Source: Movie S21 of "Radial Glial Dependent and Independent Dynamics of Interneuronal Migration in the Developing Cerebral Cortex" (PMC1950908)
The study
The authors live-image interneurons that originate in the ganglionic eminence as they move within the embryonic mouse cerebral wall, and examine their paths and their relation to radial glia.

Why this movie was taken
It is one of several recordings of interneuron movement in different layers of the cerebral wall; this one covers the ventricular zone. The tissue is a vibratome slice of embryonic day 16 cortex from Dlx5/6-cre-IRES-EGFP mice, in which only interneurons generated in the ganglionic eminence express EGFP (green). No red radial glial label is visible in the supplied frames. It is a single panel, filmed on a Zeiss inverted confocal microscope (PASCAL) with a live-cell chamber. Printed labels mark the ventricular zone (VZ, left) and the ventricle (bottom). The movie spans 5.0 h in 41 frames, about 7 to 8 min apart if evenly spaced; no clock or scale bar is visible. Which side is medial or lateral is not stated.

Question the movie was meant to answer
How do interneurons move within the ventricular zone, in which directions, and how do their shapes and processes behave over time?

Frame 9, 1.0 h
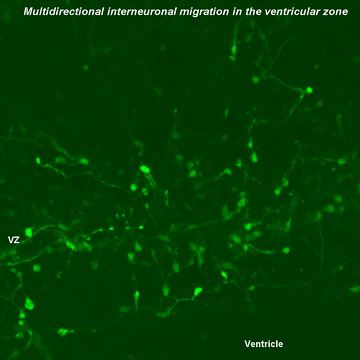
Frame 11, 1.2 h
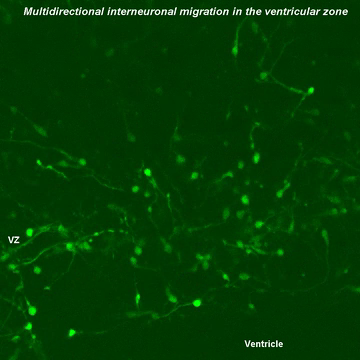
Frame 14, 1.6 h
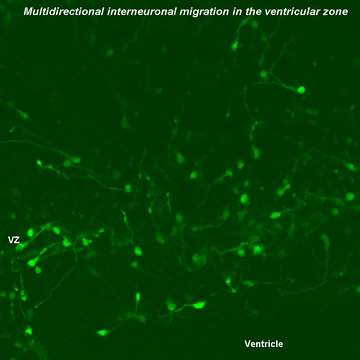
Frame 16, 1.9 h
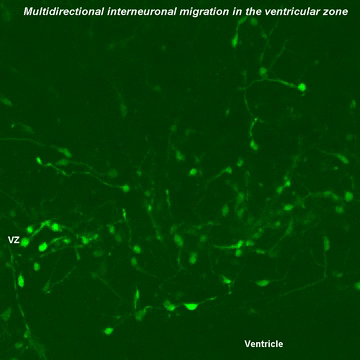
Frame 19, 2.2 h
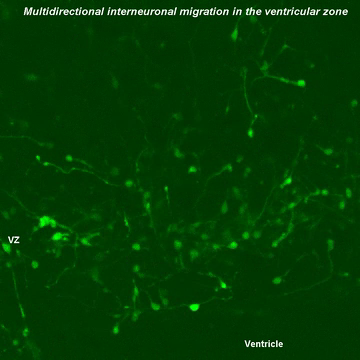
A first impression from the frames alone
The cell probably retraces its own trailing process after giving up the surface route. Frames: the soma descends toward the ventricle by 1.0-1.2 h. From about 1.4 h a thin link runs back from it to the small bright spot on its outward side, while another process extends along the surface. The soma holds between the two for more than an hour, then loses the surface process and moves back to the bright spot by 3.6 h, before leaving outward by 4.6 h. The notes describe the process bending inward at 2.8 h, but the earlier link suggests the return path was already present. Inference: the old rear process may have become the new leading one, a true polarity reversal rather than a turn of the front. The link could instead be the neighbour's process.

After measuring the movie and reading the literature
Neuron reverses using a process at its rear
One migrating interneuron stalled beside the ventricle, lengthened a process from its rear, lost its front process and left by the rear one; whether a faint earlier strand seeded that process is not settled.

What cannot be tested comes first: this movie has no centrosome, Golgi or nuclear label and no depth information, so a flip of internal polarity is inference. The account rests on one traced cell.

That cell is real and can be followed. Its soma descends almost straight to the ventricle, extends a long process leftward along the surface, and stops by about 1.2 h (frames 9-12). It rests for over an hour, loses the surface process, passes close to a small bright neighbour and leaves outward. Late steps of 18-19 pixels, and two touching somata in frames 29-35, make identity likely rather than certain.

The first reader proposed return along an old rear process, visible as a link from about 1.4 h. Part of this holds: by frame 16 the cell has a process at each pole, and it leaves by the rear one. In frames 16-18 the rear process has a bright bulb and ends free, with near-background signal beyond; it lengthens from 23 to 37 pixels by frame 19 and meets the neighbour without a gap only in frame 20. The old process dims from frame 19, and a bead at its end pulls in during frames 24-28. This favours a reversal through an opposite-pole process over a bent front, and argues against ownership by the neighbour.

Retracing the cell's own route is not supported: the soma had never been where it went next. But 'newly grown' is only moderately favoured. A thin strand lies within about four pixels of the later process in frames 14-15 and looks nearly continuous in frame 15; dim pieces appear in frames 8-13, some of them the neighbour's foot; and the outer-ring rear signal does not rise until frame 16. Against an old strand, the signal next to the soma is only 6 and 3 counts in frames 12-13.

Of four other movies opened, one shows a similar reversal by eye: Movie S12, picked because its legend says the cell turns back. The one marked cell in S22 does not reverse; S20 and S1 were not scored.

The source paper counts turning back (Fig. 3) and describes surface scanning and sprouting before the climb, but Figures 1-5 do not show process changes during a reversal. PMC10695954 describes the mechanism generally: a new branch from the soma becomes leading and the former one retracts. What remains is one more example, at the ventricular surface.

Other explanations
1. Regrowth along an old strand (the first reader's idea, loosened), about 28%. For: dim rearward pieces in f8-11, the strand in f14-15, and the forked front in f6 with one arm to the right, whose remnant could persist. Against: 6 and 3 counts behind the soma in f12-13; the soma came straight down at x 192-197, so it was not retracing its own route.
2. The link is the neighbour's process, about 7%. For: its foot points to the soma and forms much of the link in f10-13. Against: in f16-18 the process joins the soma and a dark gap separates it from the neighbour.
3. Overlap in depth or swapped identity in f29-38, about 4%. For: touching somata, 19 px step. Against: the neighbour stays put and small.
4. Bent front process, about 1%. Against: opposite processes coexist in f16-26.

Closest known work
Nearest, PMC10695954 (opened; passages): in migrating cortical interneurons branches can form from the soma or swelling, the centrosome selects one, the nucleus migrates into it and the former leading process retracts, giving polarity reversals. Same: the outward sequence seen here. Different: it deals with centrosome and cilium signalling; I saw nothing on the ventricular surface in the passages. Left as new: only one example at that surface.
PMC11412908 (opened; passages): polarity reversals counted in control and PAK3-mutant MGE cells, including slices.
PMC7642122 (opened; passages): centrosome enters the trailing process under JNK inhibition; related only.
PMC3236753 (search listing only): multidirectional migration in neonatal marginal zone.
PMC1950908 (source, opened): turning back and process sprouting in the VZ.

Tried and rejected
Lowest-cost path as proof of an early link: it chains the neighbour's foot and noise, and its null paths catch other cells in f26-28, so it is not used alone. The automatic leftward ridge follower was unstable (13 to 70 px) and merged other cells; fixed-window intensity and bead position replaced it. The claim in my first draft that growth 'from nothing' was 75% likely was lowered because of the f14-15 strand. Literature searches found no closer open paper.

